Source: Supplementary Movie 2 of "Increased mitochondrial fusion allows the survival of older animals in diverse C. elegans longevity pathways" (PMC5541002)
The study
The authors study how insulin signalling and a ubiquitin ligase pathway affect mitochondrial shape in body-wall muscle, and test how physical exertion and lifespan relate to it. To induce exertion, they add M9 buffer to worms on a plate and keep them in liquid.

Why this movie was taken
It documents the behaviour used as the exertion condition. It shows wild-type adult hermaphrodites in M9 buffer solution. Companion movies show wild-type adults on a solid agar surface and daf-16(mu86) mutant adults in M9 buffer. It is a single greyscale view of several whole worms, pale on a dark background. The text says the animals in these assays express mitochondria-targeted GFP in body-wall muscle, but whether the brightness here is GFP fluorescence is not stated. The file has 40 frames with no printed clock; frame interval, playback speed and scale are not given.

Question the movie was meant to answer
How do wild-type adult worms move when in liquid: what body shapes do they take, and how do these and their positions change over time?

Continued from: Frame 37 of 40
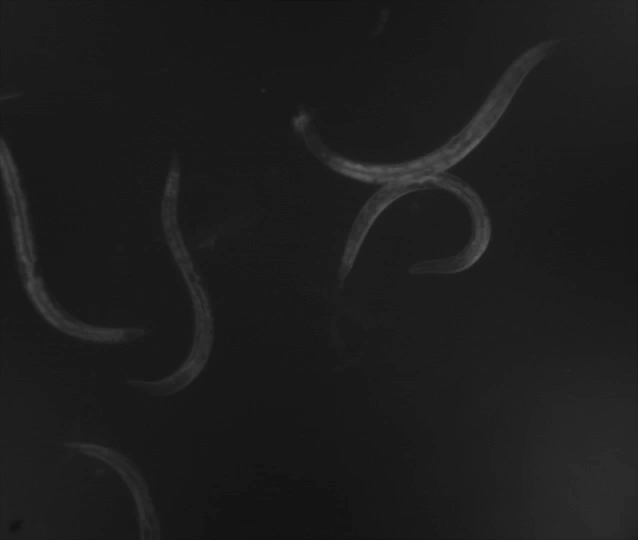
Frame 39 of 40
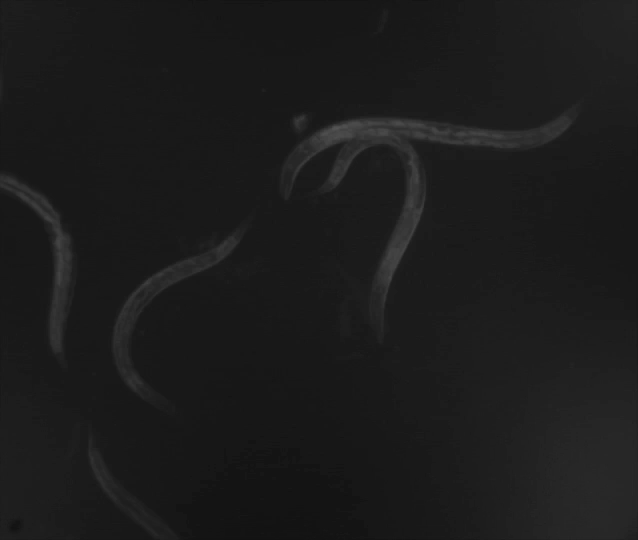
The motor circuits of the right-edge and second worms reach their deepest bends before switching sides, and both take longer than the four-frame repeat predicted. The right-edge worm's U first takes in its tail while the second worm's head curls across its own rear. A mid-body bump, perhaps the vulva, lies inside that ring, suggesting ventral shortening. Both then open from the head, leaving a trough at one tail and an arch at the other, much as in frame 34. The four-frame repeat was therefore not strict. In the frame when both nearly stall, the central worm still moves on by its usual third of a cycle, so uneven sampling is an unlikely explanation. Equal beat rates alone would not predict a shared delay either; touching bodies could have slowed each other, or the two delays could coincide by chance.

The central worm's bend moves tailward, then its front half bows the other way, leaving a tail remnant. In the lower-middle worm, a front arch replaces the trough, putting its probable vulva on the outside, so dorsal muscle has probably taken over. Nothing suggests fatigue.

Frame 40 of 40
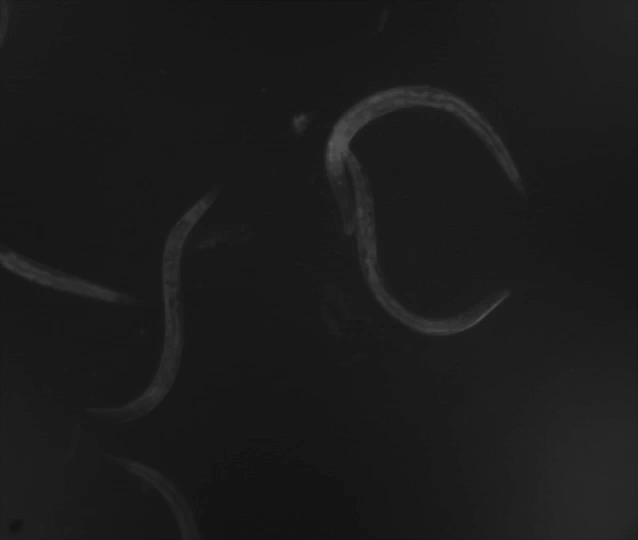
The right-edge and second worms carry their waves on by about a quarter-cycle, as muscle toward the rear joins the side first recruited at the head. The right-edge worm's head arch has spread over its whole body and erased the tail trough, while the second worm has lost its tail arch and its head trough now reaches back toward mid-body. They form facing bows like those of frame 35, so the pair kept roughly in step after the slow cycle; whether they are coupled stays open. A small notch at the second worm's mid-body, perhaps the vulva, seems to have passed from the inside of the bend to the outside, which would mean dorsal muscle has taken over.

The central worm's old C now lies only at its tail as its head swings oppositely. The lower-middle worm's tail swings across while more of its body leaves view, and the fifth animal's visible end reverses its bend.

The movie thus ends with wild-type adults still making large, alternating bends and travelling modestly: the right-edge worm has gained nearly 0.4 body length, head first, since frame 26. About seven to thirteen apparent cycles per worm are too few to test fatigue, which other work first detects after about an hour of swimming (PMC5385602). The movie gives no absolute beat rate or mitochondrial response.

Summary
Wild-type adults swim by shortening dorsal and ventral body-wall muscle in turn. From other work, cholinergic neurons excite one side while GABAergic neurons relax the other, and stretch feedback helps pass bends along. No clock is given, so times are frame numbers. Worms began in C-like arcs and shallow S shapes (frame 1), then swung their bends from side to side (by frame 6). The central worm coiled at frame 6 and uncoiled by frame 11; the second worm coiled around frames 11 to 12, 16 and 21, opening each time and ending up facing roughly the opposite way, so its coils worked as turns. From frame 18, several worms switched sides at the head while the tail kept the earlier bend, as expected of head-to-tail waves. Apparent cycles lasted about 3 frames in the central worm, 4.5 in the right-edge and second worms and 6 in the lower-middle worm. The right-edge and second worms crossed, then kept similar timing from frame 31 to 40. Bends stayed large, but other work first detects tiring after about an hour of swimming (PMC5385602), so this clip cannot test fatigue.

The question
Largely answered for shape, partly for timing. Wild-type adults in M9 swim with large alternating bends, passing through C and S shapes (frames 1, 20, 34, 40), with occasional brief coils (frames 6, 12, 16, 21, 38). Bends travel head to tail: in four tracked worms every frame-to-frame step, usually a quarter to a third of a cycle or less, runs tailward. Whole missed cycles could still mimic this, but three of the four also advance head first, as tailward waves require. Net travel is modest: about half a body length for the central worm (frames 16 to 40), nearly 0.4 for the right-edge worm (26 to 40) and 0.4 for the lower-middle worm (12 to 28). The second worm turned, and after frame 22 gained no ground headward. In the companion movies, worms on agar slide along tracks in tighter S shapes, while *daf-16* mutants in M9 also swing large C and S bends. Without time and length scales, beat rate and speed cannot be compared.

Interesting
The right-edge and second worms stayed roughly in step from frame 31 to 40, and both stalled between frames 37 and 38 while the central worm did not. Contact or fluid forces might couple their motor rhythms. Low confidence: two worms that were not touching also held a fairly steady offset for ten frames (16 to 25), so similar beat rates could suffice. Film pairs faster at varied distances, include touch-defective mutants, and compare phases with randomly paired worms.

The second worm's probable vulva lay inside its coils (frames 11 to 16, and again in 38), and it turned toward that side. Deep turns may be ventrally biased in liquid, as they are on agar (PMC5030097). Low confidence, from one animal. Score many coils with a vulval marker and muscle calcium imaging.

Several worms have a dim front section, with a pharynx-like outline, and an abrupt brighter boundary behind it (frames 20, 34, 40). Body-wall muscle runs into the head, so muscle GFP alone should not stop there; gut autofluorescence, which overlaps GFP (PMC11708769), or scattered light may contribute, which matters for reading mitochondrial signal. Moderate confidence. Image unlabelled siblings and separate the emission spectra.

